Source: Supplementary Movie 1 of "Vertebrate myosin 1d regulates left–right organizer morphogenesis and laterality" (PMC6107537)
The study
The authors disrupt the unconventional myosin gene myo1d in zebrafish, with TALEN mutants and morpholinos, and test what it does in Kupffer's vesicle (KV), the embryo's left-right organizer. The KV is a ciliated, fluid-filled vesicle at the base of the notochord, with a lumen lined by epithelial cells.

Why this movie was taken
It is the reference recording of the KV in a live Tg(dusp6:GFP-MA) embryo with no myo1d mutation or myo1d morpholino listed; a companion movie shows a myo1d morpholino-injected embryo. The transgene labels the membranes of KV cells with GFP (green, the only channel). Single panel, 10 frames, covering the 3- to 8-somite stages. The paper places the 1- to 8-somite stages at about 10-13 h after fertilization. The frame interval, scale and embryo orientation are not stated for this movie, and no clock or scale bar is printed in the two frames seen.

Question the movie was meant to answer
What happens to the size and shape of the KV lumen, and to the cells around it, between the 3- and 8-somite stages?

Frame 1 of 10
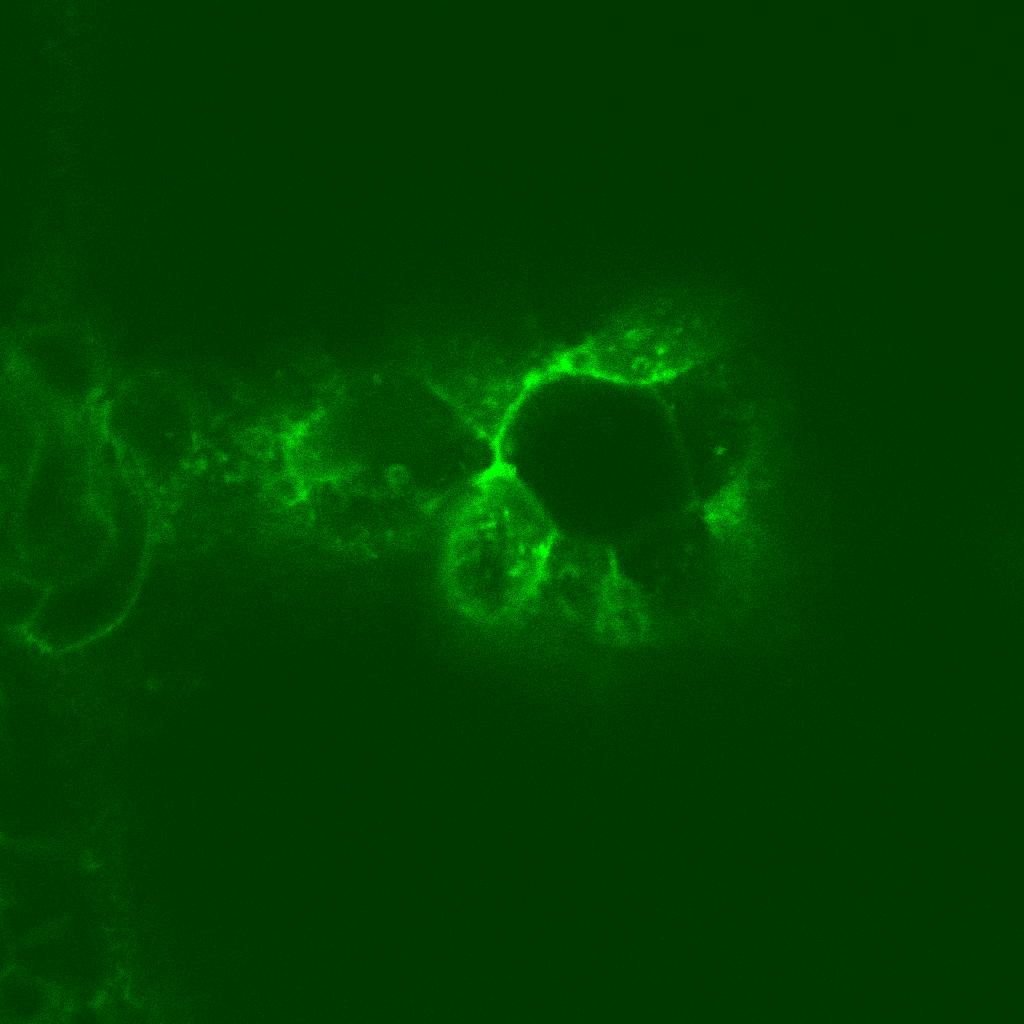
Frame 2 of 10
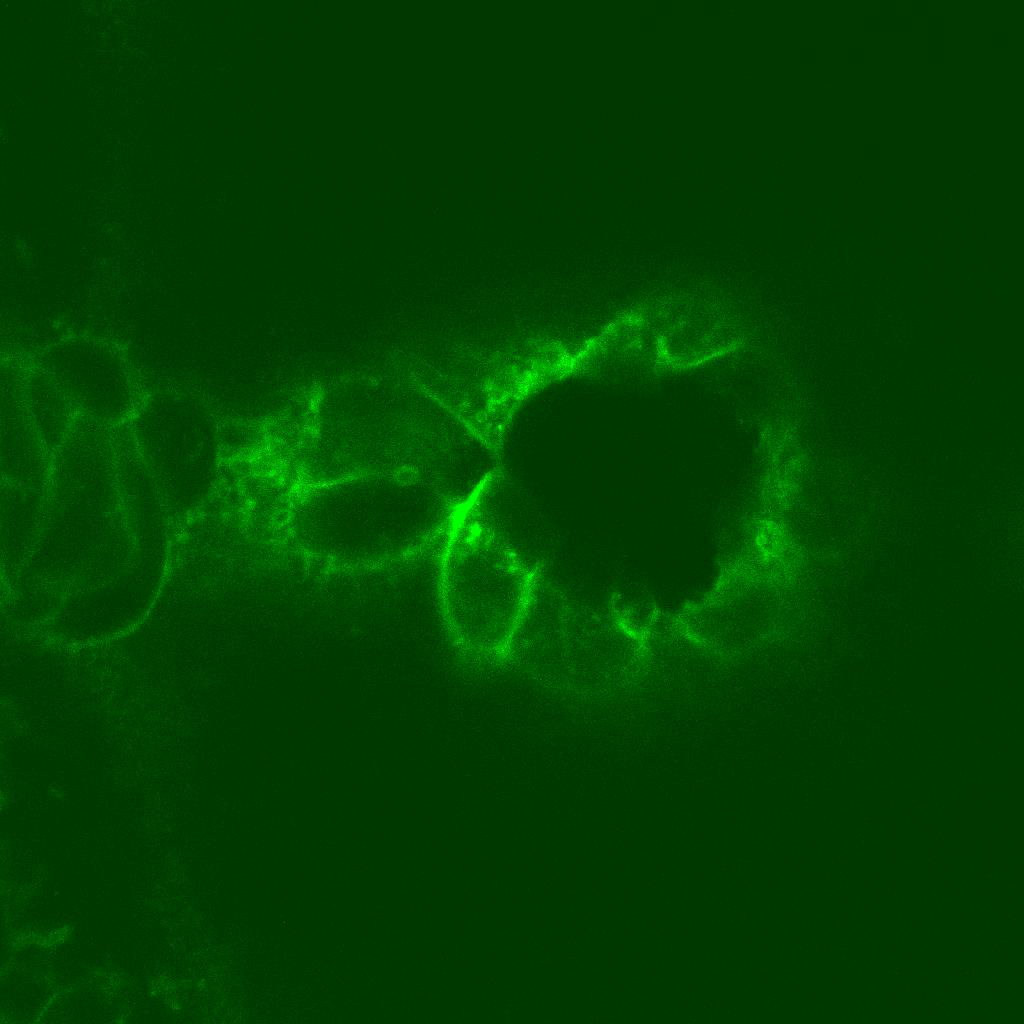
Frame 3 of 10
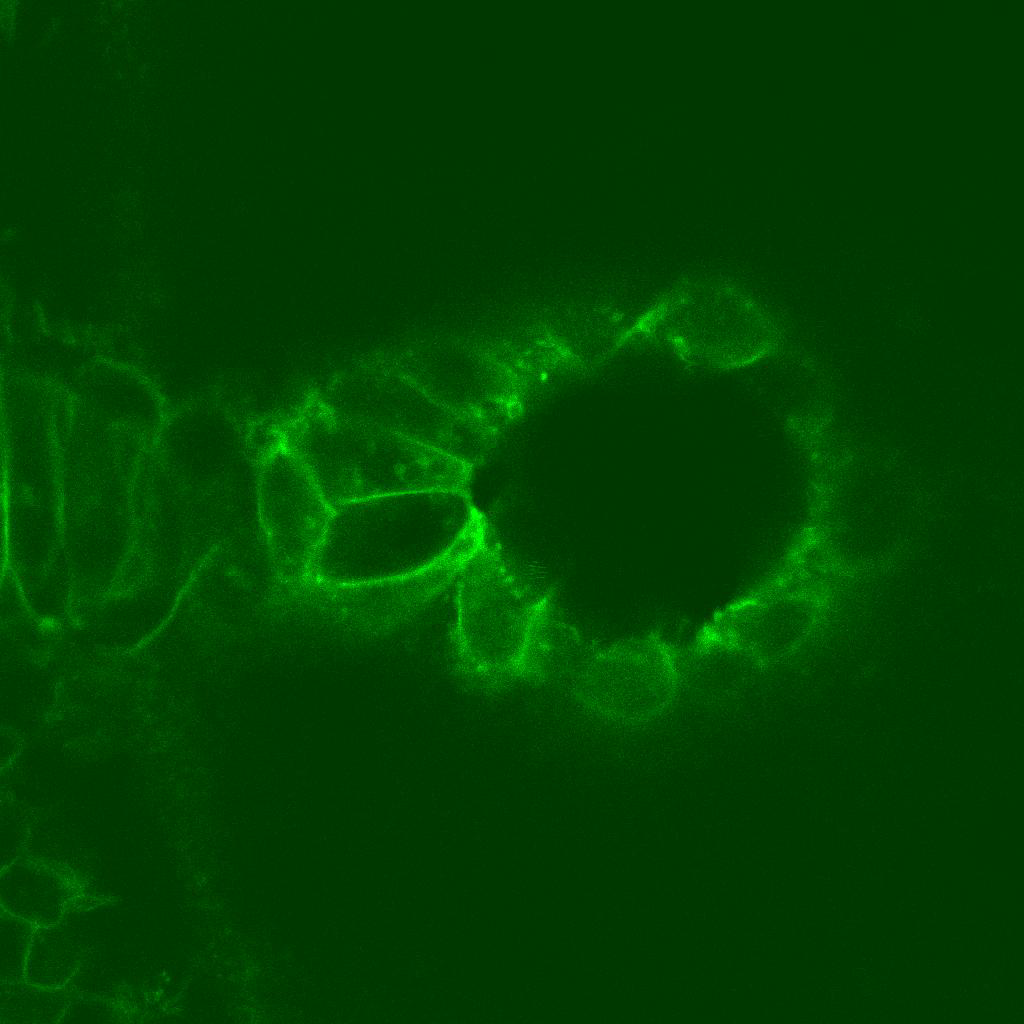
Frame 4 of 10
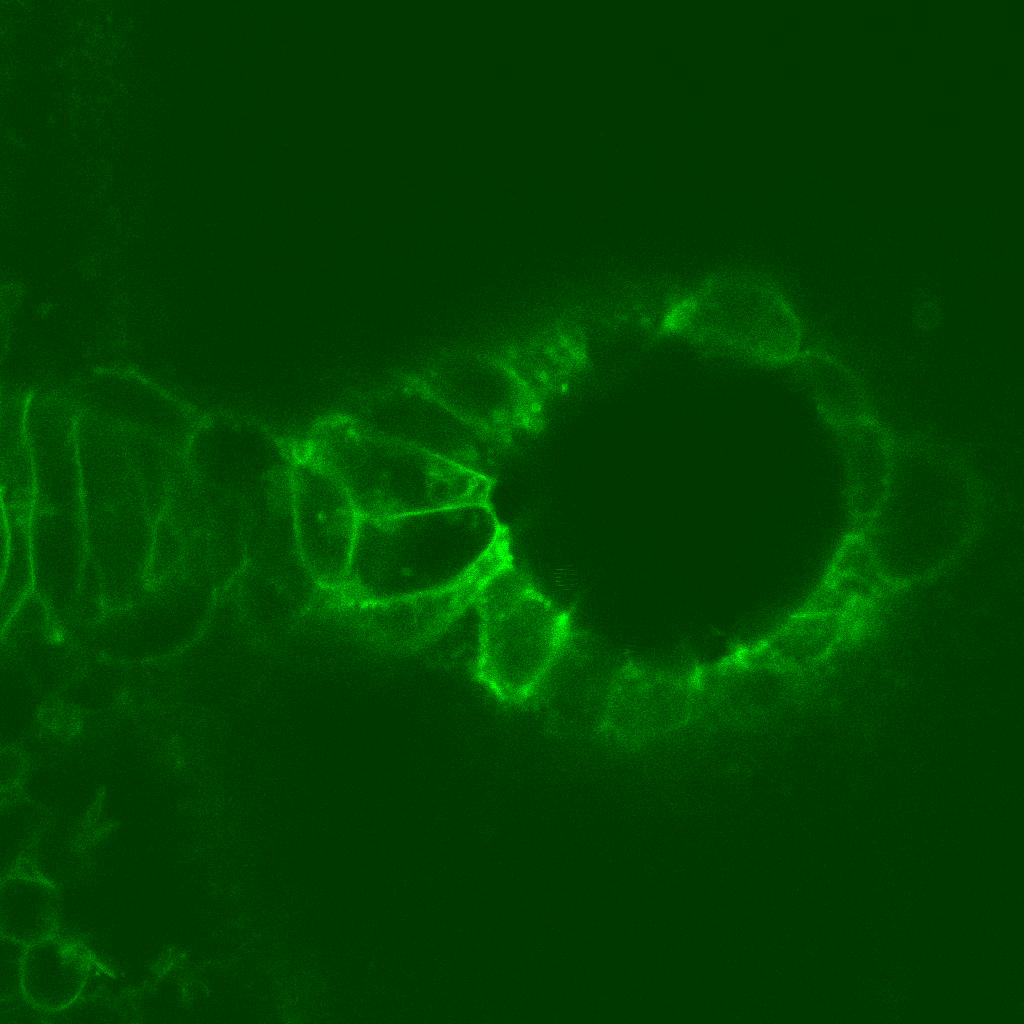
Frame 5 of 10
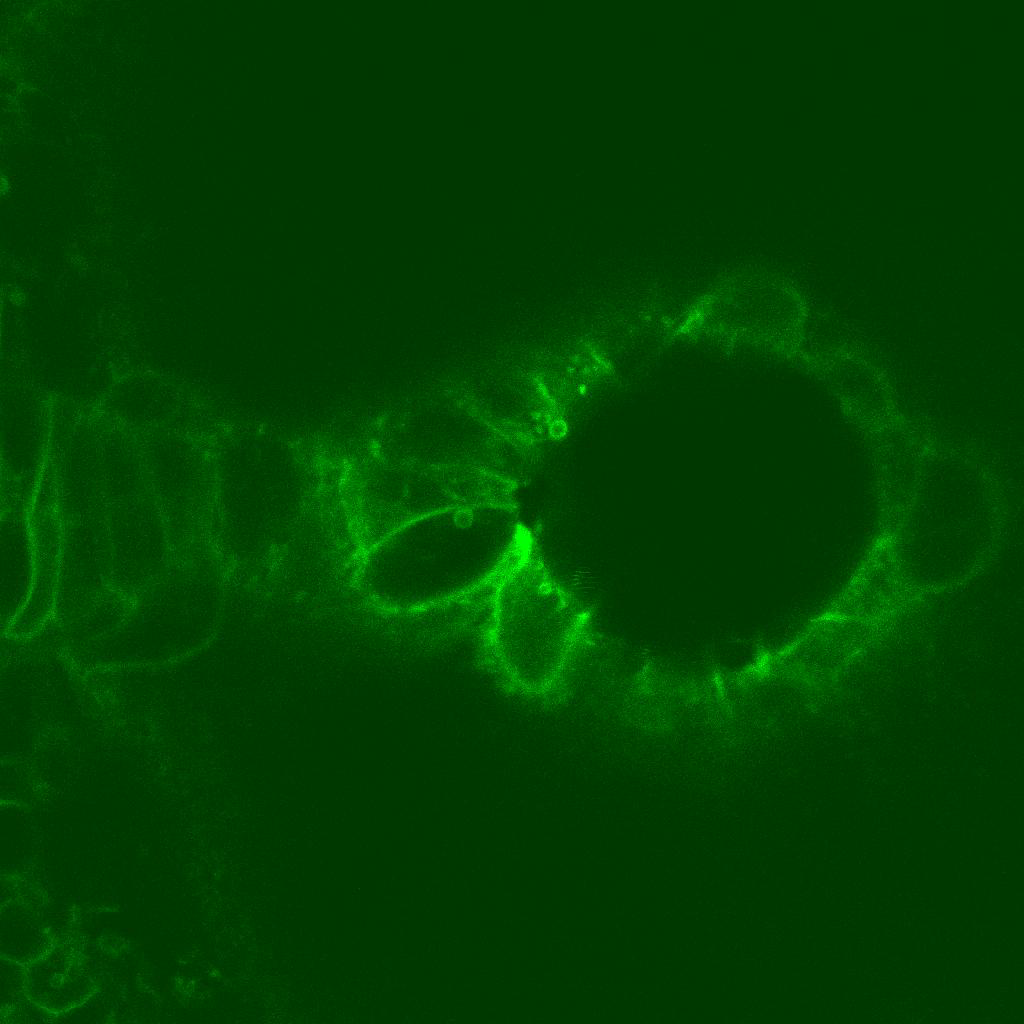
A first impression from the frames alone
Thin-walled compartments beside the lumen are replaced by open lumen in one interval. Frame 1 shows a very thin labelled wall separating the lumen from two dim compartments that contain puncta. In frame 2 the wall is gone, open lumen covers that place, and the border is scalloped with a cup-shaped membrane remnant. This is also the largest growth step of the movie. Inference: the lumen may grow partly by joining large fluid compartments (vacuoles or secondary lumens) as well as by secretion across the lining. That route would be a natural place for a membrane-binding myosin to act. No opening was caught; displaced cells or a focal shift are real alternatives.

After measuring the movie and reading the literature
Lumen replaces two walled compartments; joining not shown
Between the first two frames, the fluid space of the zebrafish left-right organ spreads over two dim, thin-walled compartments; these look more like pale cells pushed aside than fluid pockets being absorbed, although in one other movie of the paper a pale pocket does appear to open into the space.

What cannot be settled comes first: these are single planes without nuclear marker or lumen dye, so no movie here shows fluid passing from a compartment into the lumen.

Kupffer's vesicle is a fluid-filled ball of ciliated cells that inflates quickly in the zebrafish embryo. In the control movie, a thin wall beside the lumen, with two dim compartments behind it, is replaced by open lumen one frame later. The first reader asked whether the lumen grows by joining fluid pockets.

The observation is real, in one interval of one embryo. The frame-1 wall peak of 73 grey levels, between lumen (57) and compartment (63-64), is gone in frame 2, and new lumen covers 84% and 92% of the compartments. It is the largest growth step, 2.5-fold in area, and drift is too small to account for it.

The two frames do not show joining. Only 4% and 13% of the compartments' pixels are within 5 levels of the lumen. Tissue area is constant behind compartment A and rises behind B as the outer border moves outward. Pale lining cells pushed out and thinned would give this, and posterior cells are known to lose volume and flatten at these stages. Evidence on the other side remains: the cusp between the former compartments stays in place, the outer border behind A moves less than the lumen edge, and the haze-defined tissue area may reflect a changed focal plane.

Movie 5, another control embryo at 3 somites, filmed each minute, gives one apparent opening. A pocket lies against the lumen behind a dark wall; a gap appears at 8-9 minutes and the flaps draw back. Relative to the pocket, the barrier falls from 50 levels to 0 by 10 minutes. Wall contrast falls from 147 to 7, whereas five reference membranes keep about two thirds or more. Against this, overall sharpness falls by a quarter, the tissue drifts, and the pocket, at first 30-35 levels from the lumen, brightens gradually, so movement of an already connected bay into focus remains possible. The pocket's early brightness also weakens my contents test in Movie 1.

This is 1 of 5 other movies; the morphant and mutant movies gave no established opening, and one embryo each allows no comparison of genotypes.

The paper proposes delivery of small vacuoles to the lumen. Its 3- and 8-somite stills of the same line show single lumens. I found no large-pocket opening described. If real, the Movie 5 event is a larger case of a known kind. Z-stacks with a lumen dye and nuclear marker at 2-4 somites would decide.

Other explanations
1. Joining of fluid pockets in Movie 1, about 20%. For: the cusp and cup; the Movie 5 example. Against: A and B are not lumen-dark; no tissue area lost. No opening was caught.
2. Focal or z shift alone, about 15%. For: haze in frame 1, posterior tissue area rises, drift, single plane. Against: the anterior corner and neighbouring cells stay recognisable and the lumen keeps growing.
3. Death or extrusion of A and B: no debris in the frame-2 lumen; unlikely.
Movie 5 (1 pocket): gap at about 8-9 min, flaps retract. Barrier relative to the pocket itself falls from 50 (0 min) to 8-10 (8-9 min) to 0 (10 min on). Wall-centre contrast falls from 147 to 7, while 5 reference membranes keep about 66-89% of theirs, so bleaching does not explain it. Against true opening: general sharpness falls by about a quarter (95th-percentile gradient 10.2 to 7.6), drift is about 20 px down and 23 px right, and the pocket brightens gradually toward the lumen, all of which a slow z-shift onto an already connected bay would also give. True opening: about 55%.

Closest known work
PMC6107537 (source, opened): nearest. Small vacuoles reach and apparently fuse with the lumen; same idea. Left as new, if real: a large pocket beside the lumen opening through a shared wall (Movie 5), which the text does not describe.
PMC5800858 (opened, passages): posterior KV cells lose volume by ion flux and become wide and thin; explains Movie 1 without joining.
PMC12148018 (opened, passages): small rosettes coalesce before the lumen forms; earlier, cells rather than fluid pockets.
PMC10212091 (opened, passages): multiple- to single-rosette transition needs Rab11/Rab35; no pocket opening in passages read.
PMC7062744 (opened, passages): Rab11 vesicles deliver CFTR at cytokinetic bridges to start the lumen; earlier.
PMC4728361, PMC5542556 (search abstracts only): CFTR secretion and tight-junction control of KV inflation.
Older KV work outside the open collection was not checked.

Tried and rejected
Drift alone as cause of the wall's loss (12-15 px against 66-73 px). Repeated frames or saturation. Bleaching as cause of the Movie 5 wall loss.
'A and B hold the same dark fluid as the lumen': not supported, but weakened as a test because the Movie 5 pocket fails it too at its start. 'Lining consumed': not supported.
First Movie 5 script failed. A check used a fixed seed box that sat on the pocket edge in early frames, and its 'joined' time (14 min) measures the pocket reaching lumen brightness; a check with a drift-following seed replaces it (its first two frames are still at the pocket edge). Mutant-movie segmentation leaked at frames 15 and 20; not used. Focus in Movie 5 could not be separated from opening.

